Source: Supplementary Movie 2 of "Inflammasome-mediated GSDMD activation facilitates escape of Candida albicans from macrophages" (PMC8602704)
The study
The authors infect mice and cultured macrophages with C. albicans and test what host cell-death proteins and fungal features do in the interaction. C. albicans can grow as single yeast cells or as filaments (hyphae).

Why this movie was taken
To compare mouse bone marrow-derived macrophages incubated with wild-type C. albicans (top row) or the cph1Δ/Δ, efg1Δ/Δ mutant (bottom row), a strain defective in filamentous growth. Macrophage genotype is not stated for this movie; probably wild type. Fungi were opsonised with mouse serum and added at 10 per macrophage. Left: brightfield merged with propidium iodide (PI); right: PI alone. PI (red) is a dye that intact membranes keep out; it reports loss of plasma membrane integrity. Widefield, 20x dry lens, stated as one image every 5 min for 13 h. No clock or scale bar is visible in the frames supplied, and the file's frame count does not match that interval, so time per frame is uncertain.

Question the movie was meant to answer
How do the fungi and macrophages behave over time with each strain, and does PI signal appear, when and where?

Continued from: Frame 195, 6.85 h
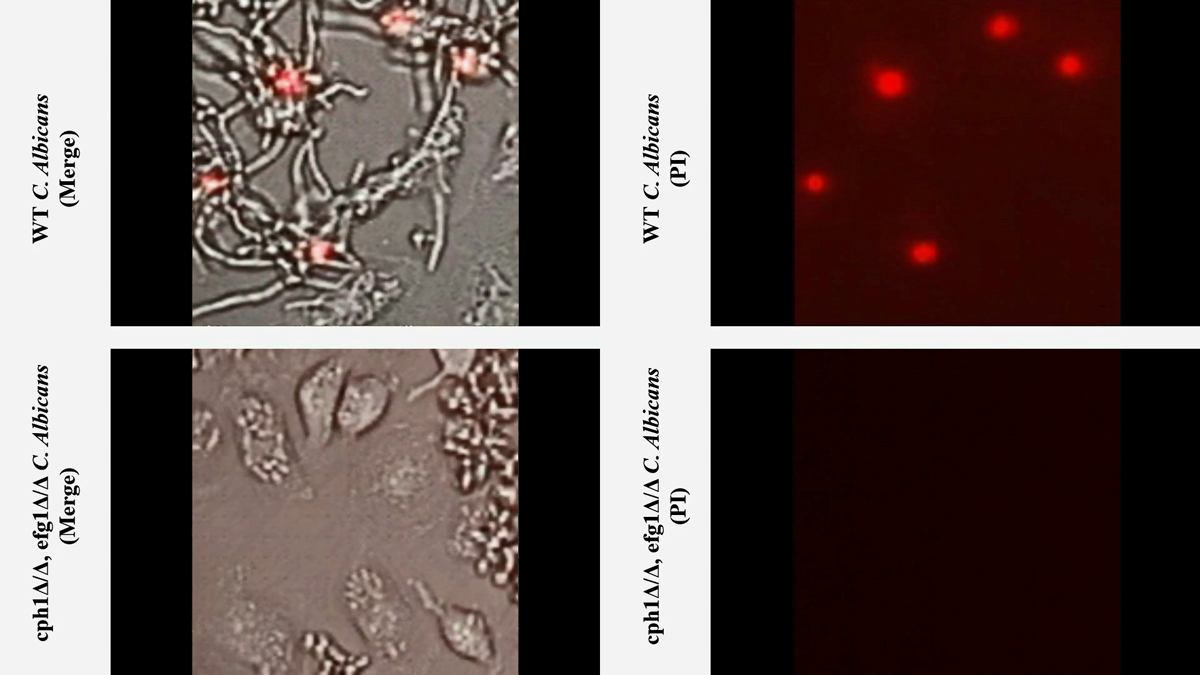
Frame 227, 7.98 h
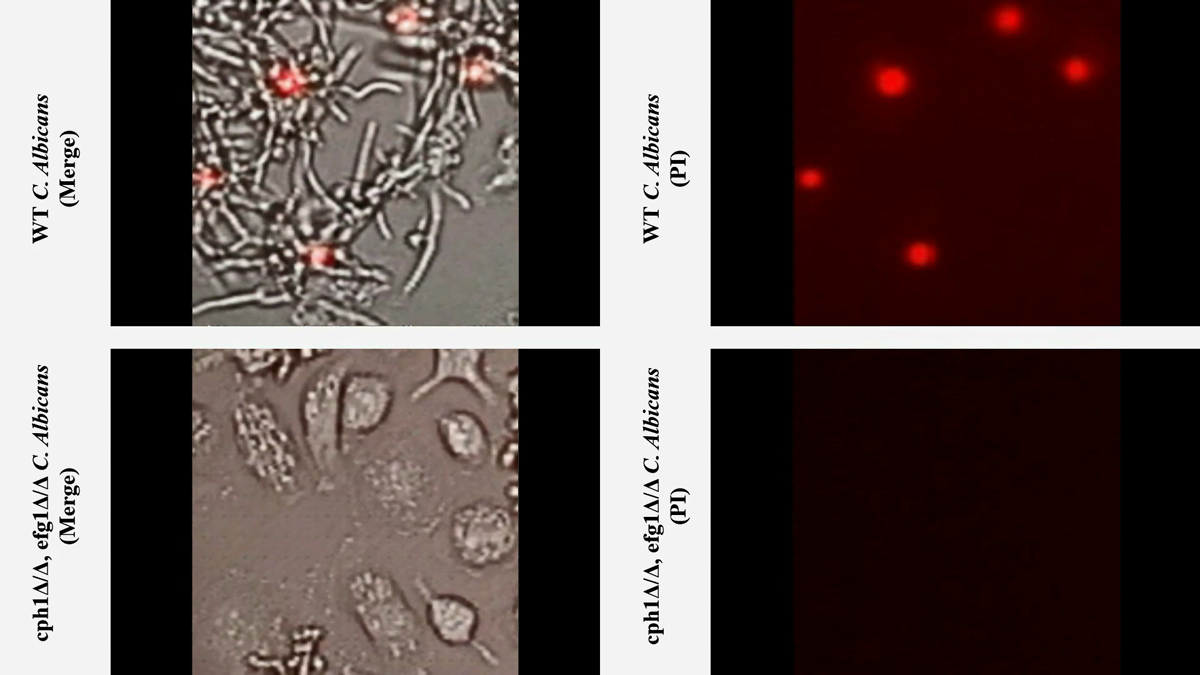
Wild-type *Candida* is turning its hyphae into a branched network: new tips emerge along the bridge, and a straight one growing upward appears first as a stub and then lengthens steadily. Side shoots follow below the bridge and near the base of the hanging filament, as expected when subapical hyphal compartments start new polarised tips, though some may come from yeasts carried in the sleeve. The stretched macrophage bunches toward the bridge's far end, leaving more hyphae bare. It and the crowded lower macrophage still exclude PI, which marks only the same five corpses.

The mutant mass at the right edge disappears abruptly, uncovering two intact macrophages, then returns in part several times, as drifting aggregates would. The upper of these two hosts rounds into a bright sphere and relaxes again by the end, so its rounding is reversible and not a step toward lysis. Other clumps come and go at the upper and lower edges. The upper-left macrophage keeps a rod-like internal texture, probably engulfed fungi, yet elongates and excludes PI: it apparently tolerates fungi that cannot form hyphae.

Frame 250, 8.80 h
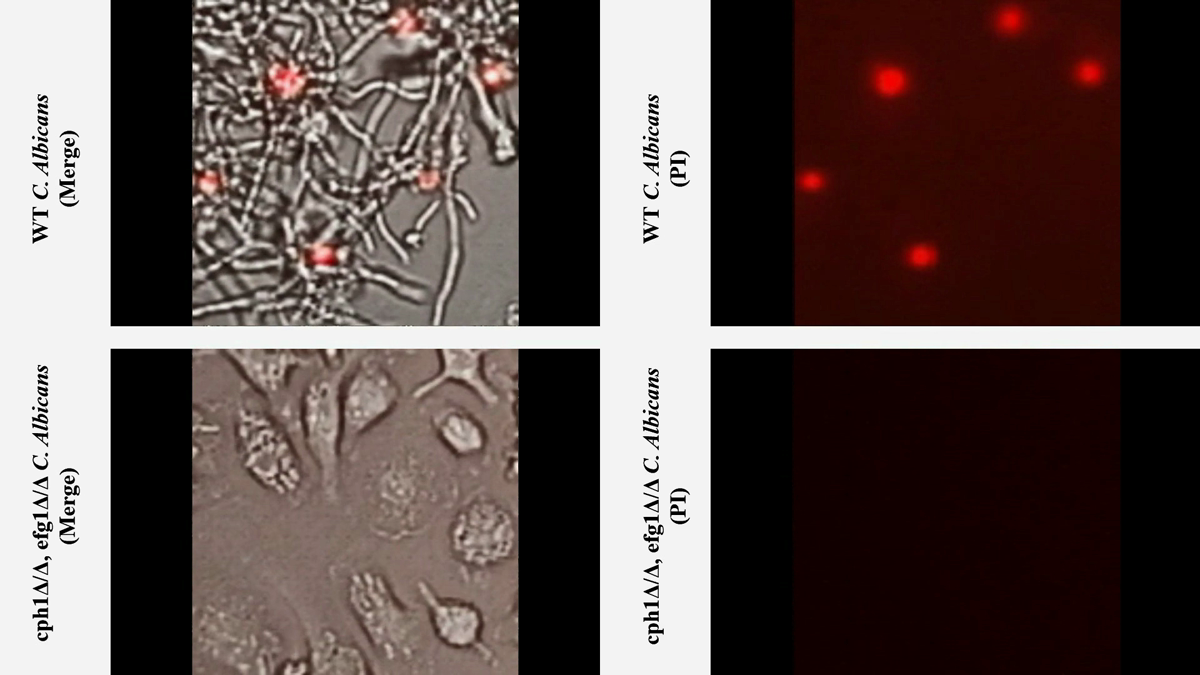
Wild-type *Candida* has claimed a sixth host: the macrophage stretched along the bridging hyphae finally loses membrane integrity. Its granular body stays bunched at the bridge's far end, then collapses abruptly as a small PI spot, probably its nucleus, appears beside the exposed filaments. The PI-only panel has not yet shown this spot, consistent with its earlier lag. Such long tolerance of distortion followed by sudden permeability suggests a threshold event, such as membrane tearing, candidalysin damage or gasdermin pores, but PI cannot separate them. The hanging hypha keeps elongating, so host death again does not check growth.

At the right edge, a PI-negative macrophage meets a hypha extending from a corpse and draws itself along the tip, probably in frustrated phagocytosis; in other work, macrophages hold hyphae too long to engulf in open, actin-cuffed tubes for at least 90 minutes (PMC5897098). The crowded lower macrophage shrinks to a granular patch beneath the lowest corpse, with no separate PI spot, so it is overgrown rather than demonstrably ruptured.

Mutant clumps leave the upper and lower edges, exposing intact macrophages. The upper-left cell retains its rod-like contents, and all still exclude PI.

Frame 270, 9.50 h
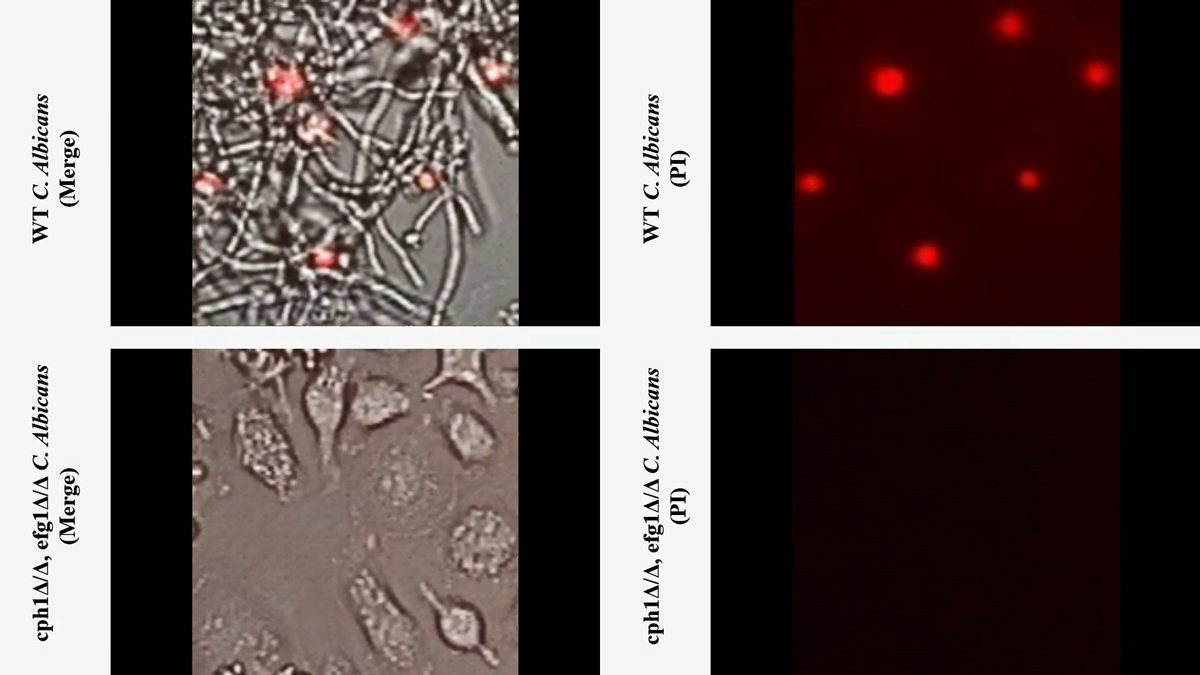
Wild-type *Candida* costs a seventh macrophage its membrane integrity, this time deep inside the hyphal network. A pale, granular cell just below the upper corpse stays PI-negative among the filaments, then abruptly takes up PI at the end of the interval. It may be the macrophage that earlier crawled onto that corpse, which would mean prolonged tolerance, but its identity is hard to trace through the mesh. The PI-only panel has not yet shown it. The sixth death is now confirmed there, faint at first and then a compact, probably nuclear spot.

Hyphae keep growing past the dead hosts, and blurred filaments beside the bridge suggest growth out of the focal plane. The macrophage that met the right-edge hypha now lies along it as a thick, granular sleeve and still excludes PI, repeating the earlier stretched host's attempt to enclose what it cannot swallow.

Mutant aggregates return to the upper edge abruptly, again favouring drift, and remain chains of short cells. The paired macrophages beside them keep reshaping, the upper-left cell retains its rod-like contents, and PI stays absent.

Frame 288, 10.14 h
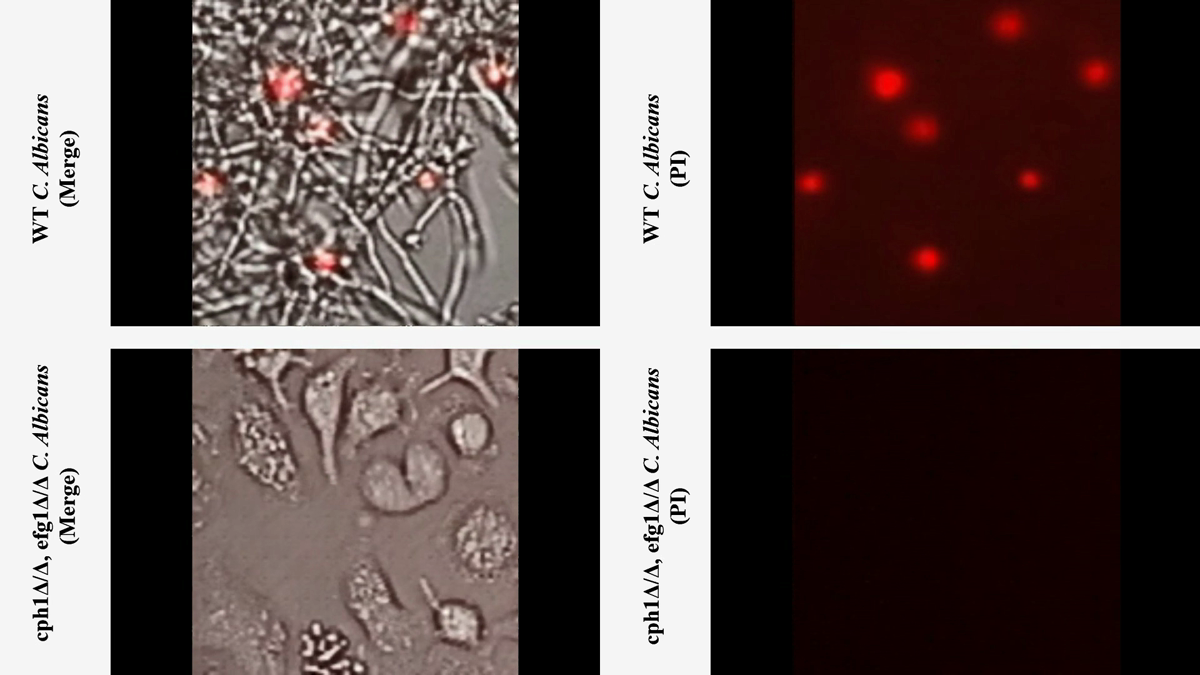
A macrophage among the mutant fungi has entered mitosis and cleaved, so this host population is not merely intact but still cycling. The flat central cell rounds up, shows a dark central bar that is probably its chromosomes aligned at metaphase, then splits within one image, at about 9.9–10 h, into two round daughters. By the end they are flattening side by side, but the cleft no longer runs right across and they are still joined or tightly touching at one end, so complete separation is not yet shown. One brief return to the flat form before the bar appears is probably a misordered image. Bone marrow-derived macrophages commonly divide in M-CSF; whether this one carried fungi is unclear. A neighbour also rounds up, through mitotic entry or stress. A beaded mutant clump arrives abruptly at the lower edge, again favouring drift, and PI stays absent.

Wild-type hyphae thicken their network, and the PI-only panel now confirms the seventh death, first faintly and then clearly. No eighth host ruptures visibly, perhaps because few living macrophages remain in view.

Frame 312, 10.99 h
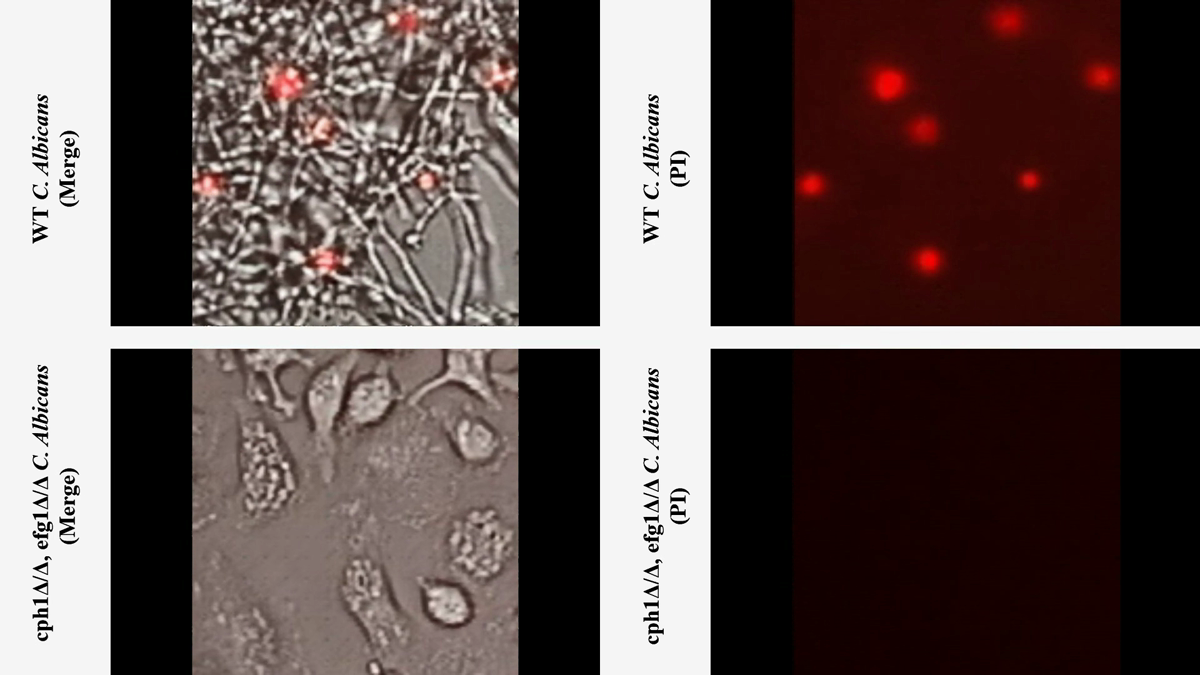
The two halves of the cleaved macrophage return to the substrate: within two or three images their rounded bodies sink into a thin, granular sheet, as expected when cells leave mitosis, rebuild integrin adhesions and push out actin-rich lamellae. The cleft between them disappears as they spread, and the sheet then appears to have one continuous margin. They may be tightly apposed or overlapping, or they may have fused back into one binucleate cell. In other work, macrophages that had engulfed *Candida* often failed cytokinesis in this way, but mainly around hyphae and not with an *efg1* mutant (PMC3430961). Either way, the product stays PI-negative and spreads like a living cell. The round cell beside it becomes more angular without dividing, so mitotic entry is now a less likely explanation for its shape. The lower macrophage withdraws its thin process and rounds, while one of the upper pair compacts. The beaded fungal clump shifts along the lower edge, then largely leaves, again without filaments. The upper-left host keeps its rod-like contents and still excludes PI.

Wild-type hyphae keep growing over the dead hosts, with more filaments, some out of focus, running into the remaining clear space. PI stays at the same seven corpses, so host lysis has plateaued, probably because few intact macrophages remain in view.

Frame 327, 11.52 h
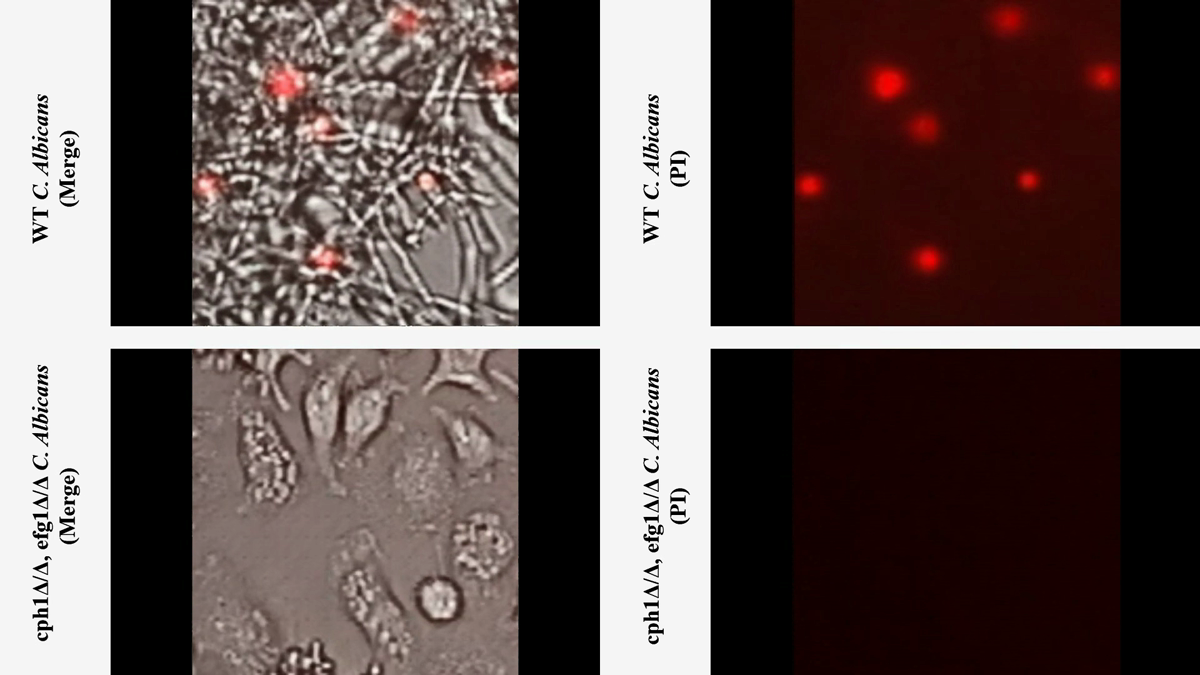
Macrophages facing mutant *Candida* are still remodelling their cytoskeleton, as living cells must. The compact one of the upper pair stretches back into a spindle beside its partner, and the rounded cell near the post-mitotic sheet becomes pointed and elongated, so its earlier rounding was reversible. The sheet itself now shows one continuous margin around one granular centre, which favours the daughters having fused back together, although an overlapping pair would look similar without a nuclear or membrane label. The lower macrophage does the opposite: it ends as a nearly perfect, refractile sphere. This could be mitotic entry, loosened adhesion or stress, but no chromosome bar is visible and it excludes PI. The beaded fungal mass at the lower edge grows abruptly, shrinks and partly returns, and rods reappear along the upper edge, again fitting drift more than budding. The upper-left host keeps its rod-like contents with no filament emerging, so any fungi it holds remain confined.

Wild-type hyphae are slowly filling the last clear space from several sides, including a filament entering at the right. PI marks the same seven corpses, still as compact spots. The network therefore outlasts the hosts it overran, while new lysis has ceased, at least among the cells visible here.

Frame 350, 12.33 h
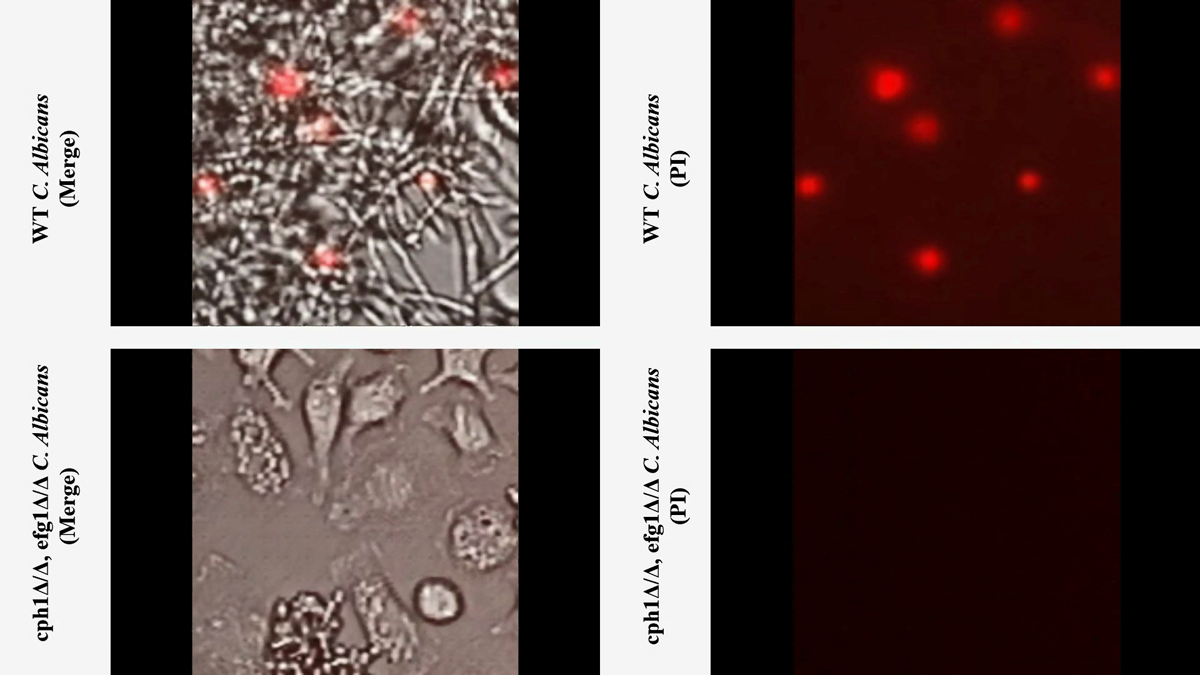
Mutant *Candida* is gathering into a large mass against a living macrophage, still only as short, beaded cells. The clump at the lower edge advances over successive images until it sits alongside the elongated macrophage, more steadily than the earlier abrupt arrivals. Drift of joined cells with some budding could do this, or a hidden macrophage could be carrying them. The host beside it stretches upward, then shortens and narrows, but excludes PI. Rods leave the upper edge again, while the upper-left host becomes more compact around its rod-like contents without any filament emerging.

The refractile sphere stays round throughout with no chromosome bar or division. Mitosis is therefore less likely than weak adhesion or stress, though its membrane remains intact. The thin central macrophage keeps changing its spread margin, as a living, motile cell would.

Wild-type hyphae crowd further into the last clear space, and new short branches appear near its upper rim. PI marks the same seven corpses, so the plateau in visible host lysis holds while fungal growth continues.

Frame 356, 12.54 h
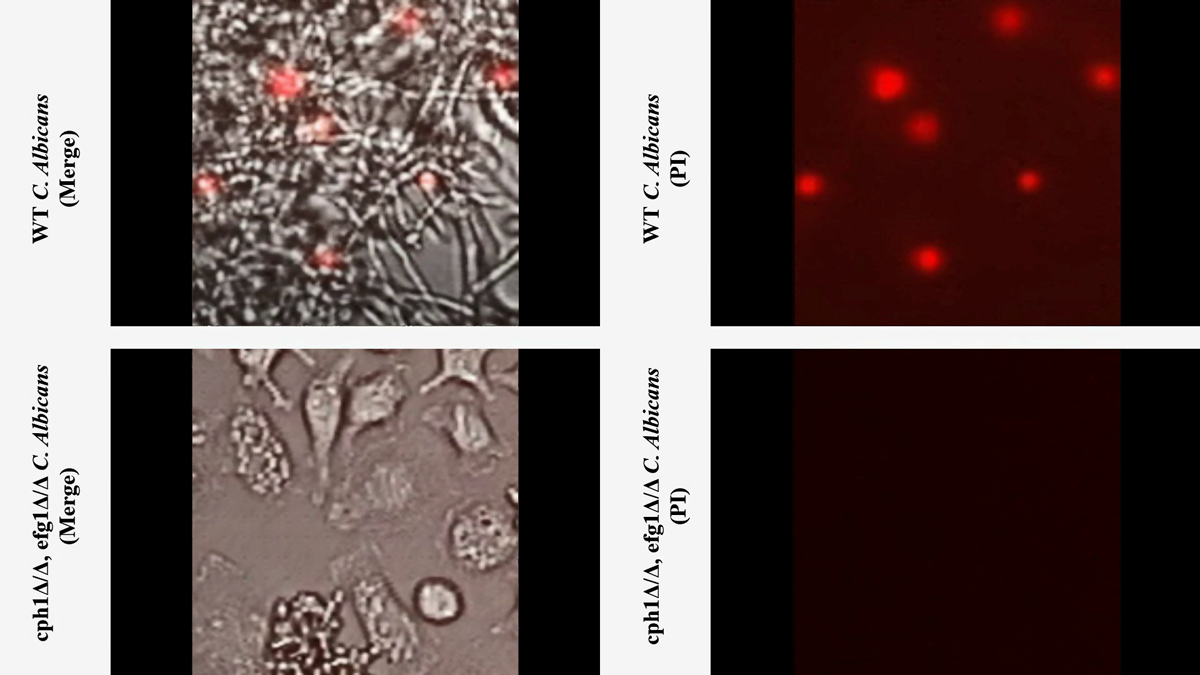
Neither population visibly changes over this interval. Every macrophage in the mutant row, including the normally restless thin central cell, holds exactly the same shape, so the images there are probably held and do not show that the cells have stopped moving. The wild-type hyphal mat only darkens and blurs slightly, which could be growth out of the focal plane or a small focus shift, and the last clear space stays open.

The end state is therefore the one already reached: PI marks seven permeable hosts beneath wild-type hyphae, and none beside the mutant, whose short cells stay clumped against or apparently inside macrophages that still exclude the dye. This ties lysis to the Efg1/Cph1 programme, but not to hyphal force alone. In other work, that programme also controls candidalysin expression and cell-wall features, so toxin damage, altered immune sensing and gasdermin pores all remain possible causes.

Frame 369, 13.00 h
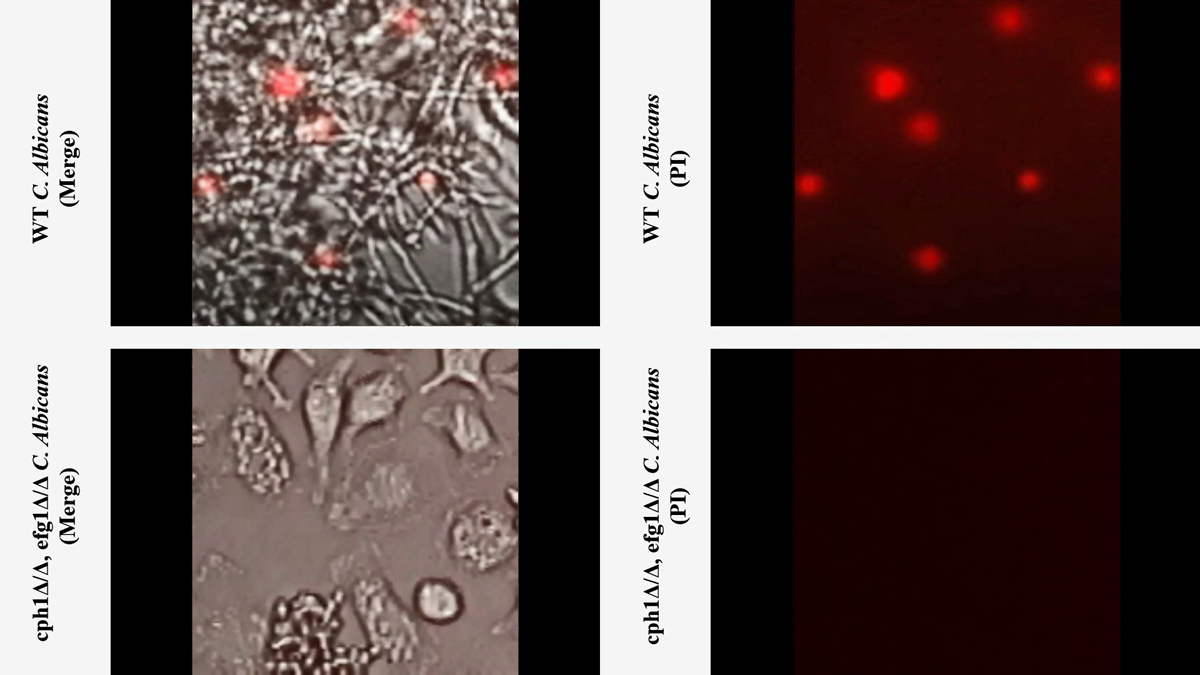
Neither population visibly changes as the movie ends. The mutant-row macrophages hold identical outlines, so these are probably still held images, and the lack of movement does not mean the cells have stopped. The wild-type hyphae neither extend measurably nor close the last clear space, and no eighth host takes up PI. The lowest corpse looks dimmer in the PI-only panel, but the background around it darkens too, so this is probably uneven signal or image processing rather than loss of nuclear DNA.

Permeability therefore remains confined to the seven hosts under wild-type hyphae. Beside the mutant, even the refractile sphere and the upper-left cell packed with rod-like contents exclude PI, so rounding and apparent fungal load are still compatible with an intact membrane. Its fungi may survive there, since PI exclusion by the host says nothing about whether they have been killed.

